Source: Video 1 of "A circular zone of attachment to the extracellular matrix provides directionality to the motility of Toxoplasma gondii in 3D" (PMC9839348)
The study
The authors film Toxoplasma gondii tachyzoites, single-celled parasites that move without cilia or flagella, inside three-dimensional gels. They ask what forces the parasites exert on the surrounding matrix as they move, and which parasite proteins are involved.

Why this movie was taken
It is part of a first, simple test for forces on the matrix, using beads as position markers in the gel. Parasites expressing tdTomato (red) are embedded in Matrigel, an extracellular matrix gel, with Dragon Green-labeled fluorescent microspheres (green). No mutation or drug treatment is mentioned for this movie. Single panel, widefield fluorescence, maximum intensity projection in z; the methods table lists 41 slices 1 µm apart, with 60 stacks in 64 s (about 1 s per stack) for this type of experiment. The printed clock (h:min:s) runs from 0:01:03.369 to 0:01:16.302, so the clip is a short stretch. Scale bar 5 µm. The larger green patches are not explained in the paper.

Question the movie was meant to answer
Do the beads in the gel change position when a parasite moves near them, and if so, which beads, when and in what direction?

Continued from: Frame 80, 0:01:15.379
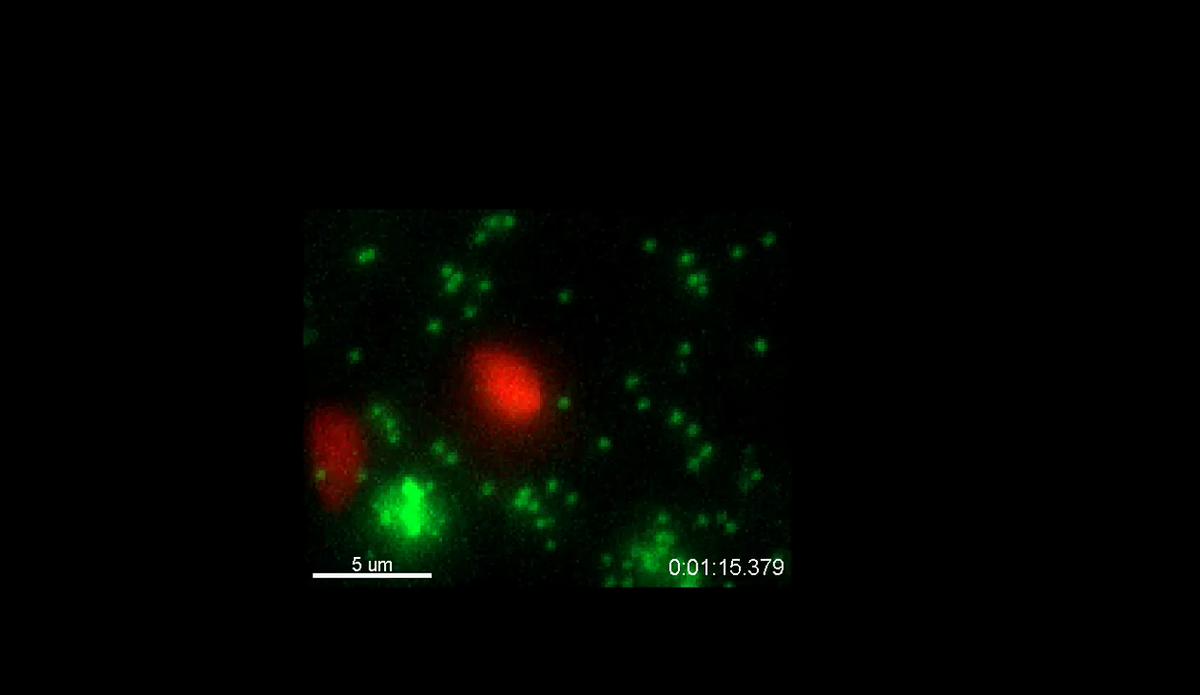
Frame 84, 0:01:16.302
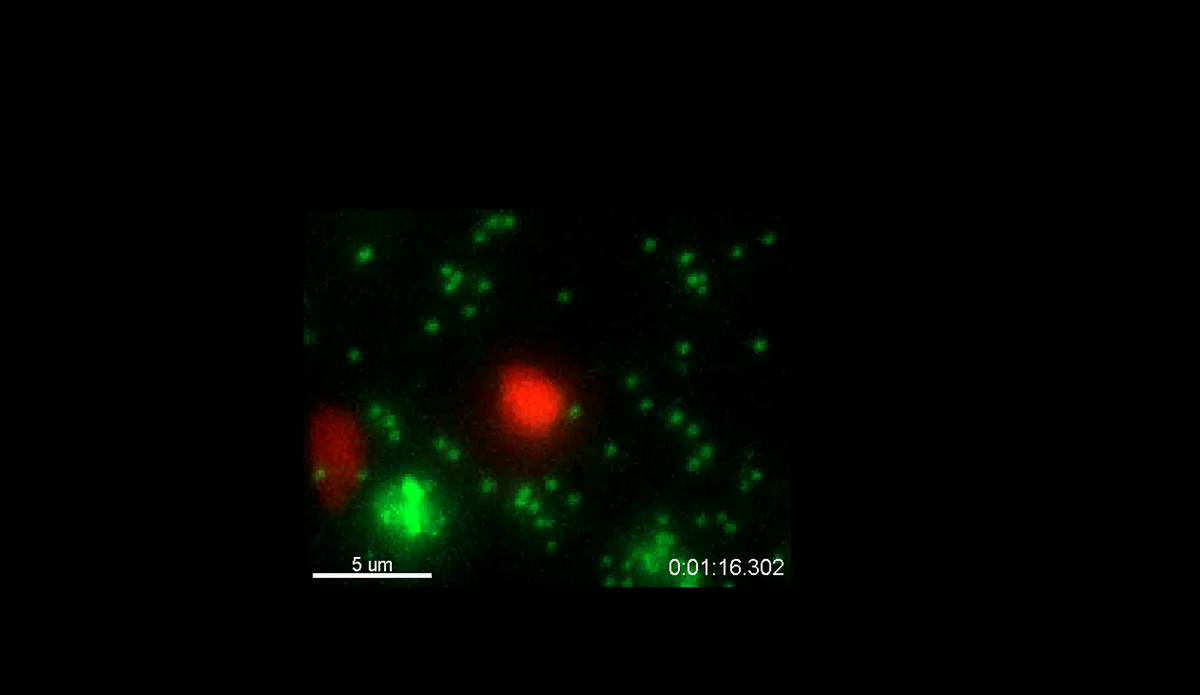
The tachyzoite surges again, its centre advancing about 1.1 µm in 0.92 s after the slow, pivoting stretch, and the gel it had drawn rearward now gives way forward. The bead beside its leading flank moves about 0.55 µm in the direction of travel, recovering most of its earlier rearward displacement, and the outer neighbour follows by about 0.4 µm. Distant beads scatter by only about 0.04 µm, so this is local.

Of the outcomes I set out, this best fits elastic recoil: adhesins probably released the stretched fibres, leaving the matrix largely elastic there. In gliding malaria sporozoites, a fall in peak traction likewise precedes a burst of speed, read as rupture of adhesions (PMC12884444). The advancing body could also have pushed the beads forward, since the gap to the flank bead narrows to about 0.3 µm.

Two beads to the side and rear shift just over 0.2 µm toward the cell, but they had drifted nearly that far the other way and now lie close to where they began, so they may be relaxing too. The beads directly behind stay displaced toward the cell. The rear gains more than the front, leaving a nearly round profile without the artificial straight edge and with no loss of total tdTomato signal, which supports a tilt into depth.

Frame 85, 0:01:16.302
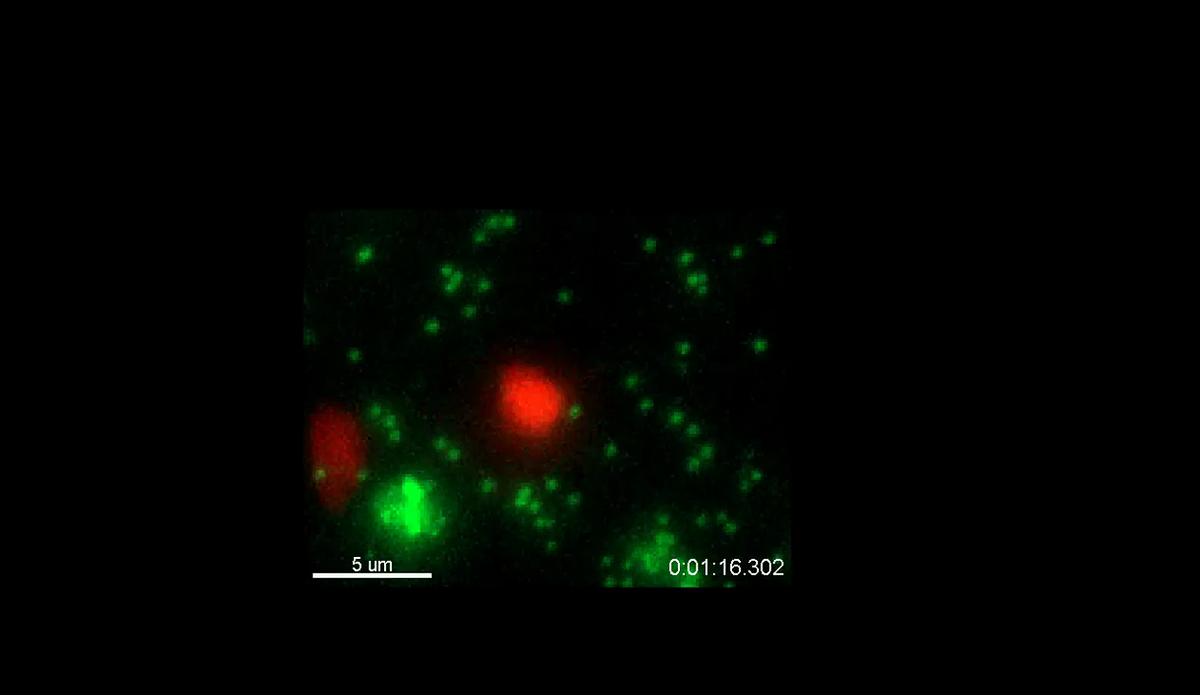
The gliding tachyzoite and the gel around it show no new behaviour, because the clock still reads 0:01:16.302 and this is the same time point held. The parasite has not paused after its surge, and the flank bead and its outer neighbour keeping their forward positions does not show that the matrix has finished relaxing.

This is the last time in the clip, so the recoil rests on one step and cannot be followed to completion. Once drift is allowed for, both beads lie within about 0.15 µm of where they started, after having been drawn about 0.7 and 0.5 µm away. A stretched elastic network would return them there, whereas a push from the advancing body would have to match the earlier pull by chance, so recoil is favoured. Pushing could still contribute, because the flank bead sits just outside the cell's leading margin. The rearward displacement before it is well supported, because it built up over several steps near the moving parasite, as expected if adhesins were hauling on connected fibres.

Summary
A gliding Toxoplasma tachyzoite draws nearby gel toward itself from ahead and behind, and the gel ahead springs back when it surges. In other work, myosin A under the membrane drives actin-coupled adhesins rearward (PMC10125020); this movie shows only movement and matrix strain. The upper parasite travels about 8 µm in projection in 12.9 s (about 0.6 µm/s, close to the 0.58 µm/s mean reported in Matrigel, PMC3906025), on a curved path that fits a corkscrew, while the lower one stays put. From 0:01:03 to 0:01:08 it slides past beads, with only small shifts, mainly at its trailing end. From 0:01:08.9 to 0:01:09.8 it turns, and beads ahead and behind move toward it. It creeps and pivots until about 0:01:12.6 as the beads ahead move in further, then advances slowly while beads behind keep following. At 0:01:16.302 it surges and the beads ahead spring forward. The standstills at 0:01:07.065, 0:01:10.760 and 0:01:13.531 are probably repeated stacks. Shortening to a nearly round profile suggests a tilt into depth. Adhesin-based traction is the likeliest cause of the bead movement, but no molecule was tested.

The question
Yes for some beads: those near the gliding parasite do move, mainly inward. After subtracting drift (about 0.3 µm over the clip, from distant beads), the bead ahead has moved about 0.6 µm by 0:01:12.608 and 0.7 µm by 0:01:15.379, inward and then rearward along the flank, and its outer neighbour about 0.45 and 0.5 µm. At 0:01:16.302 both lie within about 0.15 µm of their starting places, which favours elastic recoil, although pushing could contribute. The bead left behind moves about 0.6 µm forward, more than half of it between 0:01:07.989 and 0:01:09.836. One bead of the group the cell passed alongside follows by about 0.5 µm in small steps, and the original trailing pair by about 0.45 µm. Many other beads show only drift. One parasite, collapsed depth and a single recoil step leave force size and full direction unresolved.

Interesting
1. The strain spreads unevenly. A third bead, over 4 µm ahead, moves about 0.3 µm inward and returns about halfway, while one about 1 µm from it only drifts. Force may run along particular fibres, or the beads may differ in depth. Moderately sure; image labelled laminin and beads in 3D, and repeat in a uniform, non-fibrous gel.

2. Slowing coincides with strain and surging with release. The parasite may stay attached at one site until its grip breaks, as proposed for malaria sporozoites, in which traction falls before speed peaks (PMC12884444). Low confidence, from one cycle; correlate 3D speed with bead displacement across many cells, and compare mutants lacking myosin A or adhesins.

3. Recovery differs front to back. The beads behind remain forward at the end, when the two nearest ahead have largely returned. Either continuing tension or lasting rearrangement could hold them. Fairly sure of the displacement, unsure of the cause; film until the parasite is far away, then stop its motor with an actin inhibitor in matched cells and see whether the beads return.

